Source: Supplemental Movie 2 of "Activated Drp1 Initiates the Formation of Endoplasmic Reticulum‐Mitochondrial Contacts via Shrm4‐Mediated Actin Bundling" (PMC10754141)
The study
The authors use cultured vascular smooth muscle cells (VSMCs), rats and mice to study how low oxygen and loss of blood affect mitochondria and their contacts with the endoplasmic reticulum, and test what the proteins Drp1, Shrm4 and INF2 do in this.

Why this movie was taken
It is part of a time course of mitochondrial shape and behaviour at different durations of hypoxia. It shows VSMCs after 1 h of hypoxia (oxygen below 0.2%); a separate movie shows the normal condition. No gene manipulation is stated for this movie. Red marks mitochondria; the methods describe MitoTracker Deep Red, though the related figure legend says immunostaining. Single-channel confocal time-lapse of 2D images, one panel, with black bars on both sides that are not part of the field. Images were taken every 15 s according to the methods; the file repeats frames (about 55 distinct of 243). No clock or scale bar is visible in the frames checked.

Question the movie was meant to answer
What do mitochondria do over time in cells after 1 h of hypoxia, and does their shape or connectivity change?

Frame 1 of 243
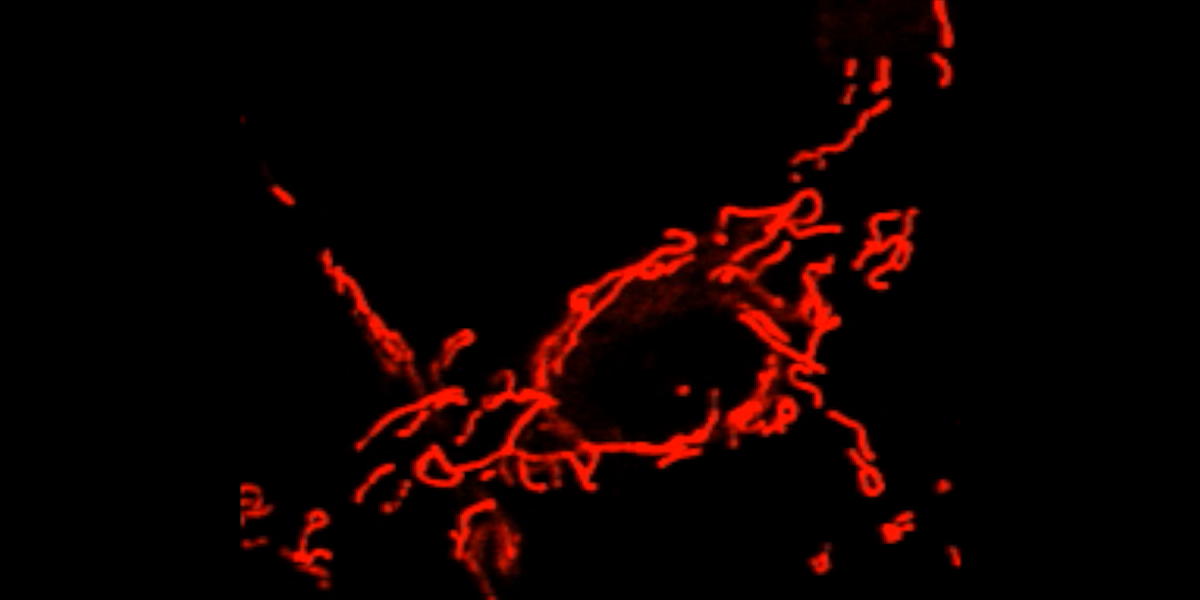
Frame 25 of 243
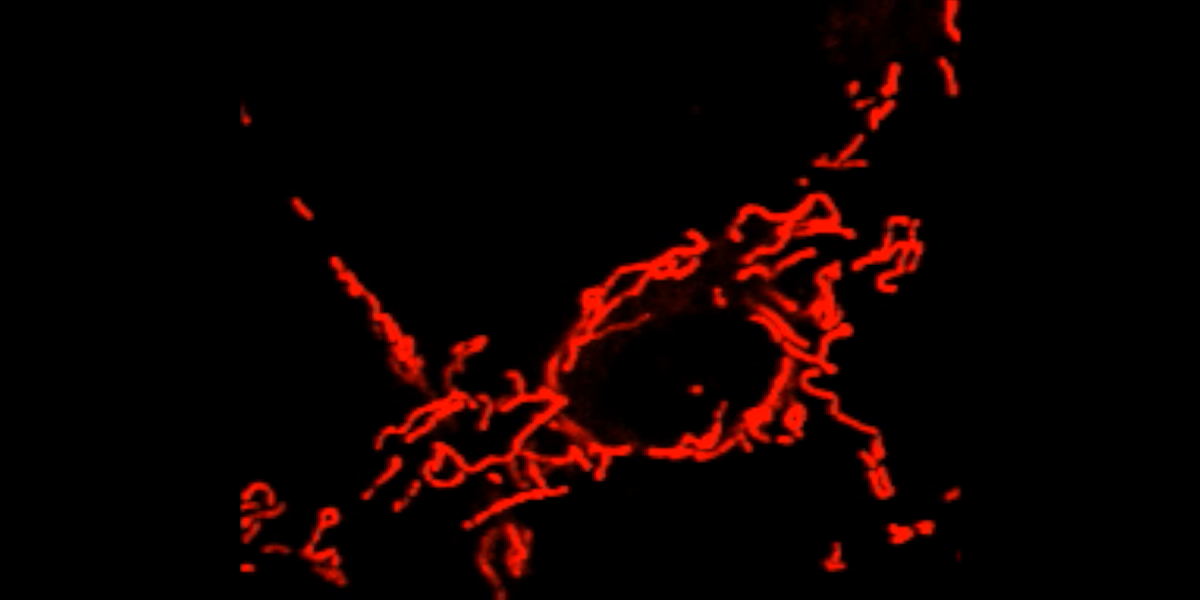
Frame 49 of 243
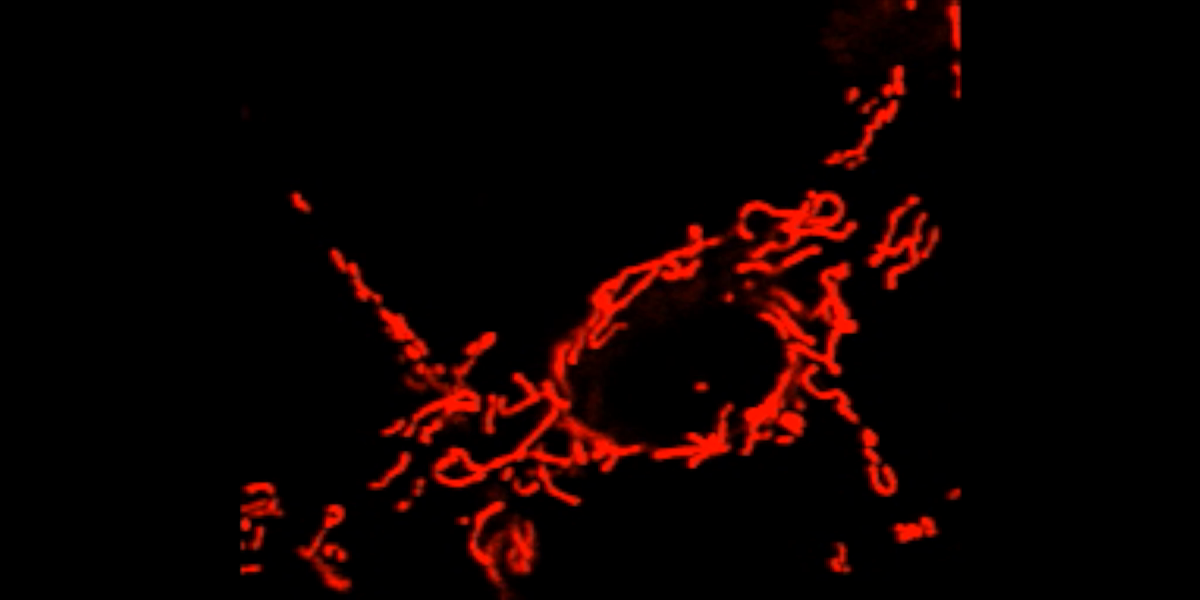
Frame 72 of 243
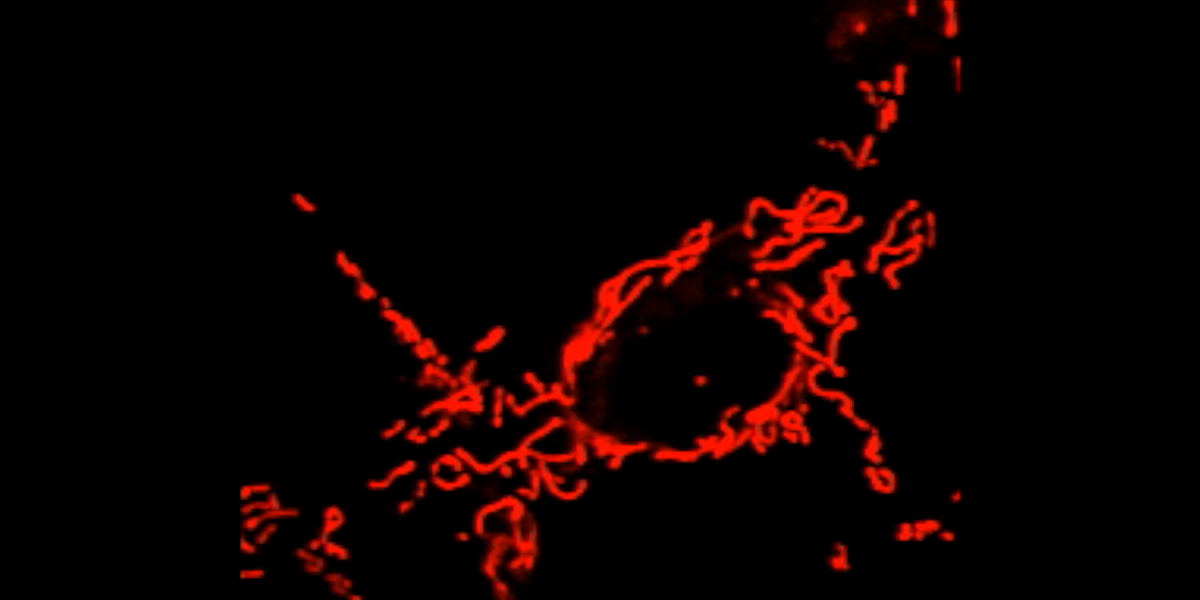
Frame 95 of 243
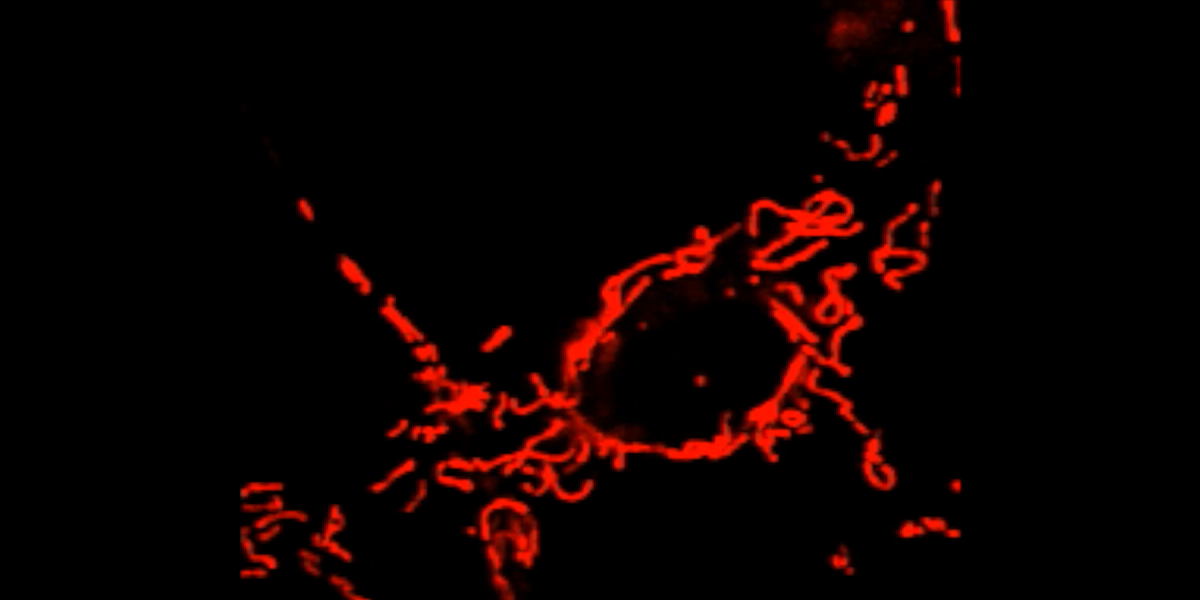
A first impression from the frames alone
Connectivity falls too quickly to be a steady state after 1 h of hypoxia. Seen: the earlier notes counted about 18 separate pieces at the start and about 36 at the end, with nearly unchanged stained area, across 11 distinct images (about 2.5 min if the stated 15 s interval holds). Inference: a network that lost connections at this rate for an hour could not still be largely tubular at frame 1. The cell may therefore be responding to something recent, such as illumination, reoxygenation on the stage or dye phototoxicity, or it may have just crossed a fission threshold. If so, the movie shows an acute transition and not the settled 1 h hypoxic state. Focus drift could inflate the count.

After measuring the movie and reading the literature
Mitochondria fragment within ten minutes in low oxygen
In one oxygen-starved vessel muscle cell the number of separate mitochondrial pieces nearly doubled in about ten minutes, too fast to have gone on for the whole preceding hour, but the paper already plots this burst of splitting and the movie cannot show whether light, returning oxygen or the hypoxia itself set it off.

The mitochondria of this hypoxic smooth muscle cell do come apart during the recording. This is one cell; no second hypoxic movie exists. The tests that would show the cause (unilluminated sister cells, stage oxygen, Z-stacks) cannot be run here.

The file contains eleven distinct images. In the main cell alone, separate pieces rise from 19 to 34 or from 22 to 40, depending on threshold, while stained area falls by 7-9%. The first reader's 18 to 36 is therefore reproduced. Single tubules in the thin processes break into short rods; the crowded perinuclear ring changes little by this count. Simulated blur lowers the count and artificial cuts raise it, so plain defocus is not the cause. A shift of focal plane remains possible.

The one normoxic cell stays flat at thresholds 50 and 80 (ratios 0.97 and 1.05, against 1.96 and 1.94). Against a clean contrast, it rises 1.55-fold at threshold 140, about as much as hypoxia (1.58), and 1.31-fold with a local threshold, mostly in its last two images as it loses stained area. Event tracking failed and did not favour hypoxia.

The first reader's clock was wrong. Figure 1E is built from this cell with panels labelled 1 to 10 min; a straight rod in image 2 of the movie is in panel 2. The movie spans about 10 min. The 15 s in the Methods is presumably the raw rate, thinned for display (inference).

Even so, about 2.5 new pieces a minute for an hour would leave each piece less than twice as long as a tubule is wide. The network is not at a steady state, as the reader argued. But the authors' time course already implies that: morphology unchanged at 0.5 h and fragmented at 1 h, Drp1 on mitochondria rising from 1 h, and about 60 against 24 fission events per cell in 10 min in 25-30 cells. A recently begun hypoxic fission phase suffices.

Whether imaging contributes is untested. For it: at low thresholds the count is flat, steps up around image 7 and levels off; no stage oxygen control is described; red mitochondrial dyes can react to laser light. Against it: the control at low thresholds, a published mean curve without lag, and raised fission in hypoxia when the same laboratory imaged only every 15 min. Both movies show settling drift, so recent placement alone does not explain the difference.

The observation holds and is in the paper. What is left is a modest caution about calling this rate the state at 1 h.

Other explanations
1. Imaging-evoked burst (light plus MitoTracker Deep Red, alone or on hypoxia-primed mitochondria), about 17%. For: at thresholds 50-80 the count is flat for about 4-6 images, steps up at image 7 and levels off (main cell); the control also shows late breaks at higher and local thresholds; red-dye laser exposure reshaped fibroblast mitochondria within seconds to a minute (PMC11853634). Against: the control stays connected at low thresholds; the published mean curve has no lag; at threshold 140 the rise is gradual. Missing test: unilluminated sister cells.
2. Reoxygenation, cooling or disturbance on transfer to the stage, about 10%. For: imaging Methods mention 37 C incubators but no stage oxygen control; drift settles (first step 11 px, later about 2 px or less), as after recent placement. Against: the control drifts similarly (8.8 px first step, 21.6 in total) without the low-threshold rise. Missing test: oxygen log.
3. Change of focal plane or dimming as the main cause, about 10%. For: high-threshold counts also rise in the dimming control. Against: blur lowers counts; hypoxic brightness and sharpness are constant (4.85-5.07); brightness-normalised counts still rise 31 to 51. Missing test: Z-stacks.
4. Steady high turnover with a chance excursion of one cell, about 3%: fusion is not plotted in Fig. 1E, and gross fission need not be net fission.

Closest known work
PMC10754141 (source, opened): nearest; same cell, same effect, plotted as gross fission events. What is left: only the remark that the net rate cannot be a steady state.
PMC7490562 (opened, same laboratory): VSMCs, hypoxia, MitoTracker Deep Red, imaged every 15 min for 120 min; excessive fission and slightly raised fusion. Sparser imaging and fission still rises, which argues against dense illumination as the only cause; numerical rates not read.
PMC11853634 (opened): red dyes plus laser give reversible constrictions in fission-depleted fibroblasts; not seen in HeLa, HUVEC or mesoangioblasts; no fission; MitoTracker Deep Red was not among the dyes named in the passage read.
PMC3873275 (abstract only): C. elegans neurons, DRP-1-dependent fission in anoxia and refusion on reoxygenation; runs against reoxygenation as the trigger, in another organism.

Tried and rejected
Split/merge tracking with optical flow: rejected, because net change (+11 hypoxia, +18 control at threshold 80) disagreed with the counts and even favoured the control; 1 min steps move tubules too far. High thresholds alone: not diagnostic, because the dimming control rises equally. Local threshold: rises in both, more in hypoxia (1.81 against 1.31). Defocus as a source of extra pieces: rejected by simulated blur. Step-like time course: kept only as a hint, because it depends on threshold. Duration of 2.5 min: rejected using Fig. 1E.

